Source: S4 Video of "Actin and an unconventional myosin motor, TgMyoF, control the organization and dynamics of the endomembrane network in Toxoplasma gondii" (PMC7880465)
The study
The authors fluorescently label organelles of the secretory pathway in the intracellular parasite Toxoplasma gondii, growing inside human foreskin fibroblasts, and film them live to ask what part the parasite cytoskeleton plays in their organisation and dynamics.

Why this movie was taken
It looks at the endoplasmic reticulum (ER), which in this parasite includes the nuclear envelope, peripheral tubules and peripheral cisternae. RH strain parasites express eGFP-SAG1ΔGPI-HDEL, which labels the ER (shown in grey/white; the host cell is not labelled). Three panels side by side: left, DMSO (solvent control); centre, cytochalasin D (CD, depolymerises actin filaments; 2 µM, 30 min); right, oryzalin (blocks microtubule polymerisation; 2.5 µM, given as 15 h in the text and 18 h in a figure legend). Widefield live imaging at 37°C, 100x objective, 4 frames per second, so 0.25 s between frames; played at 30 frames per second. No clock is printed. Scale bar 5 µm.

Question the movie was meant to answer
How do the shape and movement of the ER compare between the control and each drug treatment?

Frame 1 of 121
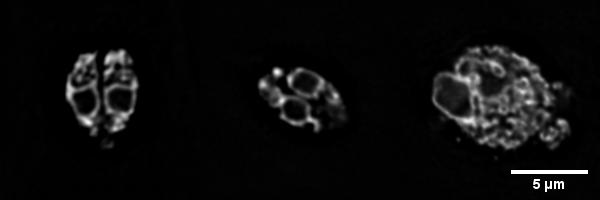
The ER of *Toxoplasma* tachyzoites is one continuous membrane system, running from the nuclear envelope into peripheral tubules and cisternae. The HDEL signal keeps the eGFP reporter in its lumen, so unlabelled nuclei and other organelles appear as dark spaces. Tachyzoites normally keep their elongated, polarised shape with stable microtubules beneath the pellicle, while short-lived actin filaments support organelle transport and inheritance. The experiment asks which of these holds the ER in place and which moves it.

In the control, two slender parasites, each about 5.5 µm long, lie side by side, probably sisters from one division. Each has a single nuclear envelope ring, a meshwork at one end (probably apical) and denser ER at the other. A faint ER-containing body lies just behind both basal ends, where a residual body would be.

After cytochalasin D, two nuclear envelopes remain intact, with ER in coarser patches and few resolved tubules. These parasites may be tilted or sectioned differently, so this is not yet a clear actin effect.

Oryzalin has the strongest effect: a rounded mass about 8 by 7 µm has a nucleus with nearly twice the control's cross-section at one edge, and ER spread as loops and short tubules, still meeting the nuclear envelope. In other work, oryzalin-treated parasites keep growing and copying DNA but cannot form daughters, and often fail to segregate their genome (PMC7343853). That fits this mass, so lost ER polarity may be partly indirect. One frame cannot show motility.

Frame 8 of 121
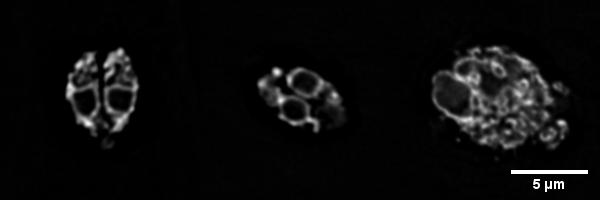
Peripheral ER in the control parasites remodels within about 1.75 s, while the nuclear envelopes keep their shape and position. In the probable apical meshwork, gaps between membranes change outline. Behind one nucleus, clumped ER draws into a smoother band along the parasite's edge, and a faint strand spans the gap between the two basal ends after about 1 s, then shrinks to a spot. The strand may be a tubule entering a link between sisters, but could simply have passed through focus; the fainter body behind both basal ends is separate and stays. Tubules sliding or being pulled, probably by motors, would suit this speed, though thermal motion also contributes.

After cytochalasin D, the ER patches and the branched tubule beside one nucleus barely move. That fits a need for actin, but little resolved ER is available to compare.

In the oryzalin-treated mass, small loops keep rearranging, while the large nucleus and an outlying curved ER cluster keep their places. So ER can lose its polarity yet remain mobile. In other work, subpellicular microtubules of parasites grown in oryzalin are shortened according to dose (PMC8744746), so some may persist here and a microtubule role is not excluded.

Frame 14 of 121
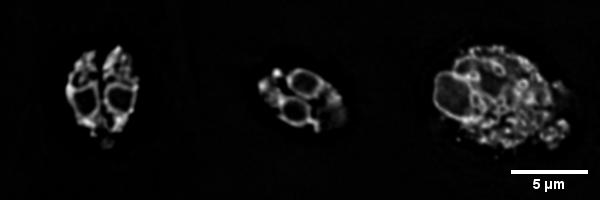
The oryzalin-treated mass keeps a working tubular ER network: beside the enlarged nucleus, a hazy band resolves over 1.5 s into a thin, straight tubule joining a loop near the nuclear envelope to a central cluster of small rings. Those rings change size and outline within a few frames, as expected if three-way junctions slide and polygons close, though tilt through the focal plane could contribute. Other loops, including a spindle-shaped one and a bright small ring, persist, so they may be ER wrapped around unlabelled organelles. The outlying curved cluster also keeps its overall form, with only its arc varying in brightness.

In the control, gaps in the probable apical meshwork keep shifting, while the nuclei hold their places. Between the basal ends the spot draws out into a strand again, so that ER is mobile. The faint body behind both basal ends, about 0.6 µm across, stays put, favouring a lasting ER-containing structure there, perhaps the residual body.

After cytochalasin D, the patches and branched tubule still change little, consistent with actin-dependent movement but not proof of it.

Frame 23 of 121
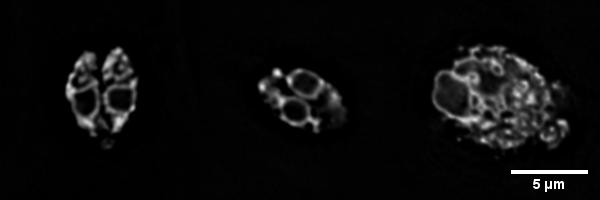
The oryzalin-treated parasite mass keeps rebuilding its ER while its framework holds. The straight tubule between the nuclear envelope loop and the central rings lasts only about a second: it bows and is replaced by an arch, and the stacked rings merge and then shrink to a tight junction. Larger meshes then open beneath it. Junction sliding and polygon closure fit this best, since neighbouring membranes stay sharp, arguing against a simple focus shift. The spindle-shaped loop, the ring at the nuclear envelope and the more distant small ring persist, strengthening the idea that they wrap organelles.

In the control, the apical meshwork in one parasite rearranges into a clearer loop around a dark space. The nuclear envelopes stay in place but change outline slightly, so they are probably pliable and tugged by attached ER. The basal spot remains.

After cytochalasin D, the bright patches and forked tubule keep their positions, with only minor changes in outline. ER motion there is reduced but not shown to be absent.

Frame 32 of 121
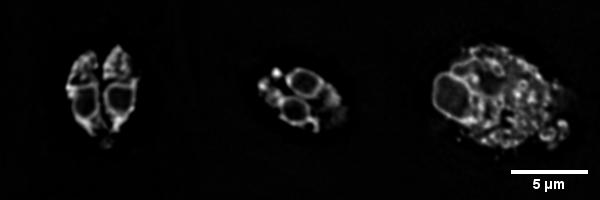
Control parasites keep redistributing ER around nuclei that stay anchored. Behind one nucleus, a broad ER patch and a neighbouring spot stay distinct for most of the interval, then in the last half second or so draw into one tapered strand toward the basal end. This repeats the earlier clump-to-band change and suits tubules or small cisternae being pulled or fusing, though a slight tilt could join them optically. The same nucleus starts to narrow where a bright ER clump abuts its outer apical corner. In the sister, apical ER surrounding a dark space closes into denser strands, while a short tubule at the nuclear envelope's outer corner swings outward and back, and the boxy envelope becomes a smooth oval. Both changes support a pliable envelope.

After cytochalasin D, the branched tubule loses a short spur and becomes a plain hook. Residual motion therefore persists, possibly thermal or actin-independent, but the overall layout holds.

In the oryzalin-treated mass, central rings give way to smaller puncta and a larger gap opens below them. The outlying curved cluster is unchanged in form, so it may enclose a lasting organelle.

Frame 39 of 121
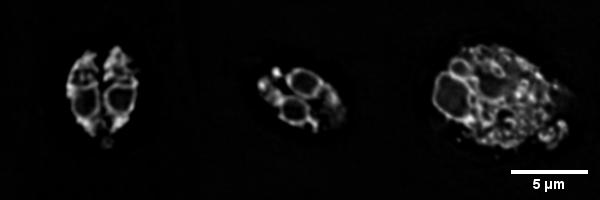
In the oryzalin-treated mass, ER attached to the enlarged nucleus changes shape abruptly and then settles. An elongated loop, drawn out toward the peripheral ER, rounds into a ring about 1.2 µm across within roughly half a second and then holds that form. Release of a pulling tether, or a junction sliding toward the nucleus, would explain this snap, though a deformable organelle turning inside the loop is also possible. Nearby, a bright knob on the envelope opens into a small triangular loop, and a hazy band sharpens again into a tubule bridging to the central junction, so this connection recurs.

In the control, the tapered basal strand broadens back into a patch, so that gathering was reversible, while apical gaps reshape. The same parasite's nuclear envelope is indented by roughly 0.2 µm at its outer apical corner, where bright ER presses on it or overlaps it. The faint body behind the basal ends again looks ring-like, probably ER membrane around an unlabelled centre.

After cytochalasin D, the hook keeps its bend and the patches stay put, fitting small, local fluctuation rather than directed remodelling.

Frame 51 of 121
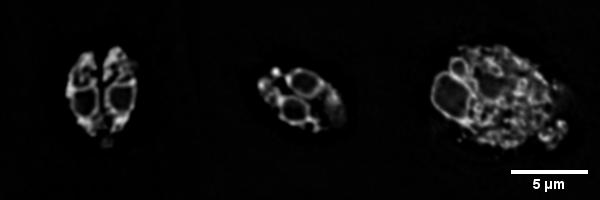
Control parasites keep the same ER layout but rewire it locally within 3 s. In one, two short ER segments in the apical gap line up as a strand within about 1 s, then curl into a hook near the corner of the nuclear envelope. In its sister, apical strands regroup until an oblique one runs toward the envelope. Tubule sliding and new junctions would explain both, although out-of-plane segments could contribute. The first parasite's envelope loses its corner indentation within about a second, while the sister's flattens and thickens on its inner basal side as its outer corner stays put. Both suggest that ER deforms an anchored but pliable nucleus.

In the oryzalin-treated mass, tubules fill the large gap below the centre within about 1 s, so this was an open mesh rather than a stable organelle. The ring beside the nucleus narrows again by the end; the rounded state I described was therefore temporary, which suits a pliable compartment under changing pull.

After cytochalasin D, the patches stay in place and only the branched tubule's tip changes, turning outward, so ER movement remains small and local.

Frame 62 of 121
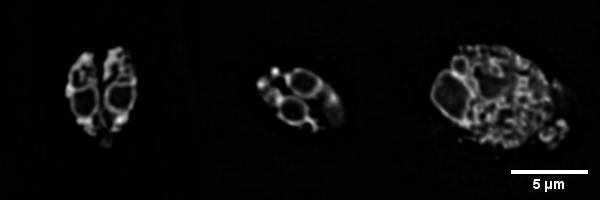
The oryzalin-treated mass keeps remaking ER polygons on a framework that mostly stays put. On the far side of the large dark space from the nucleus, a bright bar of ER beneath a small ring breaks up: a second opening appears below it within about 1.5 s, and the bar then thins until the ER looks like a ladder of adjoining meshes. Tubules sliding apart, or a small cisterna opening into tubules, would explain this. Closer to the nucleus, another small ring opens into a branched hook. The smoothly bordered dark space between them persists, so it probably holds a large unlabelled organelle or a nuclear lobe, unlike the transient meshes.

In the control, the sister's flattened nuclear envelope rounds up again within about a second, supporting elastic deformation. Diffuse ER on the inner basal side of the other parasite gives way to a fine strand toward the basal end, by extension or by entering focus.

After cytochalasin D, the patches hold position; only the fork and the lateral ER's brightness vary slightly.

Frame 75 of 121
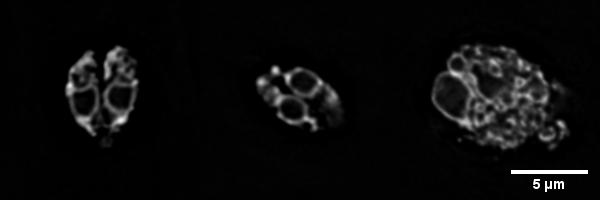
The oryzalin-treated mass turns one ER pattern into another by moving junctions, without rebuilding the whole network. The ladder of meshes beyond the large dark space loses its rungs: its square upper unit shrinks to a three-cornered ring within about 1.75 s and then holds, while a wider gap opens below it. Toward the parasite's edge, a larger ring, about 1 µm across, gradually sharpens from haze, so it probably entered focus or wraps an organelle. Beside the nucleus, an upright tubule and its side branches become two stacked small rings, and a thin tubule then sharpens along the dark space's border to a new small ring.

In the control, the open apical loop of one parasite is crossed by new strands, leaving smaller gaps, and its basal ER again gathers into a tapered strand, so this gathering recurs. In the last second, a faint strand again spans the gap between the sisters' basal ends. ER may be extending into a link between them, since in other work sisters exchange cytosol through the residual body (PMC6372287), but overlap in the image is also possible.

After cytochalasin D, the layout stays fixed, with only slight changes at the branched tubule and lateral haze.

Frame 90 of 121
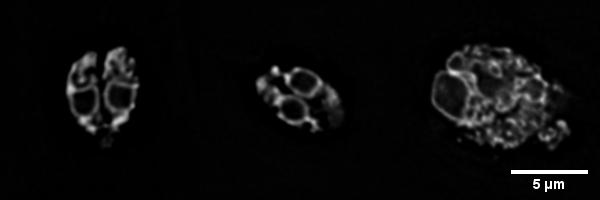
The oryzalin-treated mass reroutes ER along the border of the large dark space. The thin tubule reaching the new small ring blurs within about 2 s. The ring sharpens into a diamond, and in the last 0.75 s it opens into a smooth cup joined to ER leading toward the three-cornered ring, leaving a gap toward the nucleus. A sliding junction or lost tubule connection would explain this switch, though the preceding haze means out-of-plane movement may contribute. The two stacked rings beside the nucleus break into smaller meshes. The three-cornered, spindle-shaped and outlying loops persist, so remodelling is local.

In the control, one parasite's apical strands give way to a hooked loop around a reopened gap, while its tapered basal strand broadens again, confirming reversibility. The faint strand between the basal ends persists for most of the interval, longer than the early one. The sister's nuclear envelope flattens on its apical side as a short tubule projects from its outer corner, consistent with pulling by attached ER.

After cytochalasin D, one bright patch slowly lengthens along the parasite's edge over about 3 s, by spreading or a focus change. The rest of the layout holds, so motion there is slow and local.

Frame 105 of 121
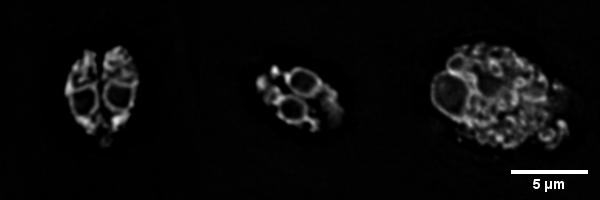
The oryzalin-treated mass shifts its ER connections around the large dark space again. A small ring pinches off in the base of the cup within about 0.75 s, and the cup's outer arm then gathers over 1 to 2 s into a thick strand linked to the three-cornered ring. That ring rounds up as its straight outward tubule is lost and replaced by a curved one, as expected if tension along the tubule had held its corners out. The same tubule had formed part of the neighbouring 1 µm ring, whose upper border therefore thins while its lower border straightens into a bar. Its outer rim and hazy, rounded interior remain, so it could still wrap an organelle or be ER tilted out of focus. The spindle-shaped and outlying loops persist.

In the control, one parasite's hooked apical loop opens into strands running toward the nucleus, and the sister's flattened envelope rounds again. The strand between the basal ends breaks within about half a second, leaving a spot, then partly extends again.

After cytochalasin D, a patch beside one nucleus slowly resolves into a small ring, by local opening or a focus change. The overall layout still holds, so actin loss appears to leave slow, local motion.

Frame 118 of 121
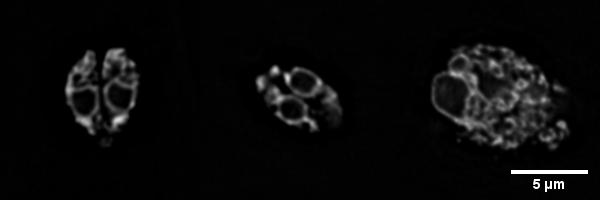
The oryzalin-treated mass keeps recycling its ER junctions to the end of the recording. Beside the enlarged nucleus, the small meshes give way within about 1 to 1.5 s to roughly parallel upright tubules under an arch of ER, and this arrangement then holds. At the edge of the large dark space, the thick arm bends round and closes with a faint arc into a rounded loop enclosing small rings. About 1.5 s later the arc fades and a tighter curl remains at the base, by junction sliding or movement out of focus. The spindle-shaped loop, the outlying curved cluster and the large nucleus persist.

In the control, apical gaps reshape and the sister's envelope slopes toward one corner, consistent with pulling on an anchored nucleus.

After cytochalasin D, the small ring blurs back into a patch, which weakens the case for lasting local opening. Both nuclear envelopes there have kept an almost fixed outline throughout, unlike those in the control, so the forces that bend the envelope seem to be lost as well. Overall, oryzalin-treated ER is disordered but mobile, whereas ER after actin disruption barely moves; one example of each cannot establish mechanism.

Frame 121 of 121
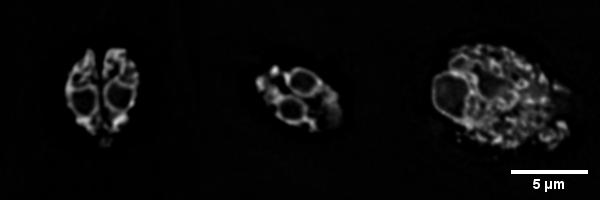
Over this last 0.75 s the oryzalin-treated mass makes only small, local ER changes. The ER strand leaving the basal corner of the enlarged nucleus fades into haze, and a hooked loop below the central curl loses its side within about half a second, leaving a short bar and a separate spot. Loss of a tubule connection or movement out of focus could explain either. The upright tubules beside the nucleus, the tight curl and the spindle-shaped loop all hold, so framework and fast remodelling still coexist.

In the control, gaps in the apical meshwork reshape while both nuclei stay anchored. After cytochalasin D, the ER layout does not visibly change.

The movie therefore ends as it ran: ER motion is weakest after actin disruption, and oryzalin mainly alters ER and parasite organisation. This is consistent with actin, probably with myosin motors, driving much of the movement, but the movie tracks neither, and a few parasites filmed in one plane cannot prove it.

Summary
The *Toxoplasma* ER joins an anchored nuclear envelope to a peripheral network that remodels within seconds, probably by tubule sliding, junction movement and fusion. Over 30 s, the control parasites kept their polarised layout while the ER at the probable apical end repeatedly opened and closed gaps. Basal ER in one parasite drew into a tapered strand by about 8 s, broadened by 9.5 s, gathered again by 18.5 s and broadened by 22 s, so this change was reversible. Nuclear envelopes also bent and recovered.

After cytochalasin D, ER patches and a branched tubule kept their arrangement throughout, and nuclear outlines hardly changed. Slow local changes remained: one patch lengthened from about 20 to 23 s and another briefly opened into a ring near 27 s. Residual motion may be thermal or actin-independent.

The oryzalin-treated mass had lost normal shape and polarity before filming, probably because its daughters could not form. Its ER stayed connected and active: a loop beside the enlarged nucleus rounded within about half a second near 8 s, and meshes around a dark space rearranged, especially from 15 to 29 s. Some changes may include movement through focus.

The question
The movie answers partly. Control ER is polarised and mobile (compare frames 1, 23, 51 and 90). After cytochalasin D, both nuclear envelopes remain intact and peripheral ER appears as coarser patches with little movement; its layout in frame 1 is nearly unchanged in frame 121. After oryzalin, ER spreads through a rounded mass with an enlarged nucleus, but keeps rearranging (frames 23, 51, 90 and 121). With drift removed and nuclei left out, the correlation between ER images 5 s apart is about 0.76 in the control, 0.92 after cytochalasin D and 0.73 after oryzalin, so oryzalin leaves ER about as mobile as the control.

Actin therefore probably supports ER movement, while oryzalin mainly alters organisation, perhaps indirectly: in other work, treated parasites replicate DNA without forming daughters (PMC7343853). Another movie of the same study agrees on actomyosin: ER after myosin F depletion changes less than its own control (0.90 against 0.65 at 5 s). The limits are one field per condition, few resolved tubules after cytochalasin D, one focal plane, and possible survival of shortened subpellicular microtubules after oryzalin (PMC8744746).

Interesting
1. Control nuclear envelopes bend and recover within seconds (frames 28 to 42, 49 to 55 and 90 to 105) while the nuclei stay put. Their outlines fluctuate by about 0.05 µm, against about 0.015 µm after cytochalasin D and 0.065 µm after oryzalin. Actin-dependent pulling by attached ER may deform a pliable, anchored nucleus. Confidence is moderate, as tilt or overlying ER could mimic this. Fast volumetric imaging with an independent nuclear marker, before and after acute actin or myosin F loss, would test it.

2. A faint ER-containing body, at times ring-like and about 0.6 µm across, persists behind the control parasites' basal ends, and a faint strand intermittently spans the gap between those ends (about 1 to 8 s, and again from about 18 s). They may be ER in the residual body and in a connection between sisters; in other work cytosolic GFP passes between sisters through the residual body (PMC6372287), but ER continuity is not shown here. The body's persistence is fairly certain, but its identity is not. Photobleaching one parasite's ER and following signal in the body, strand and sister, with a residual body or actin marker, would show whether the lumens connect.

3. The oryzalin-treated mass keeps a smoothly bordered dark space, a spindle-shaped loop and an outlying curved ER cluster amid changing ER. These may be organelles or a nuclear lobe that shape the network around them. Persistence is clear for all three, while their identities are guesses. DNA, apicoplast and mitochondrial markers, followed by correlative electron microscopy, would identify them.

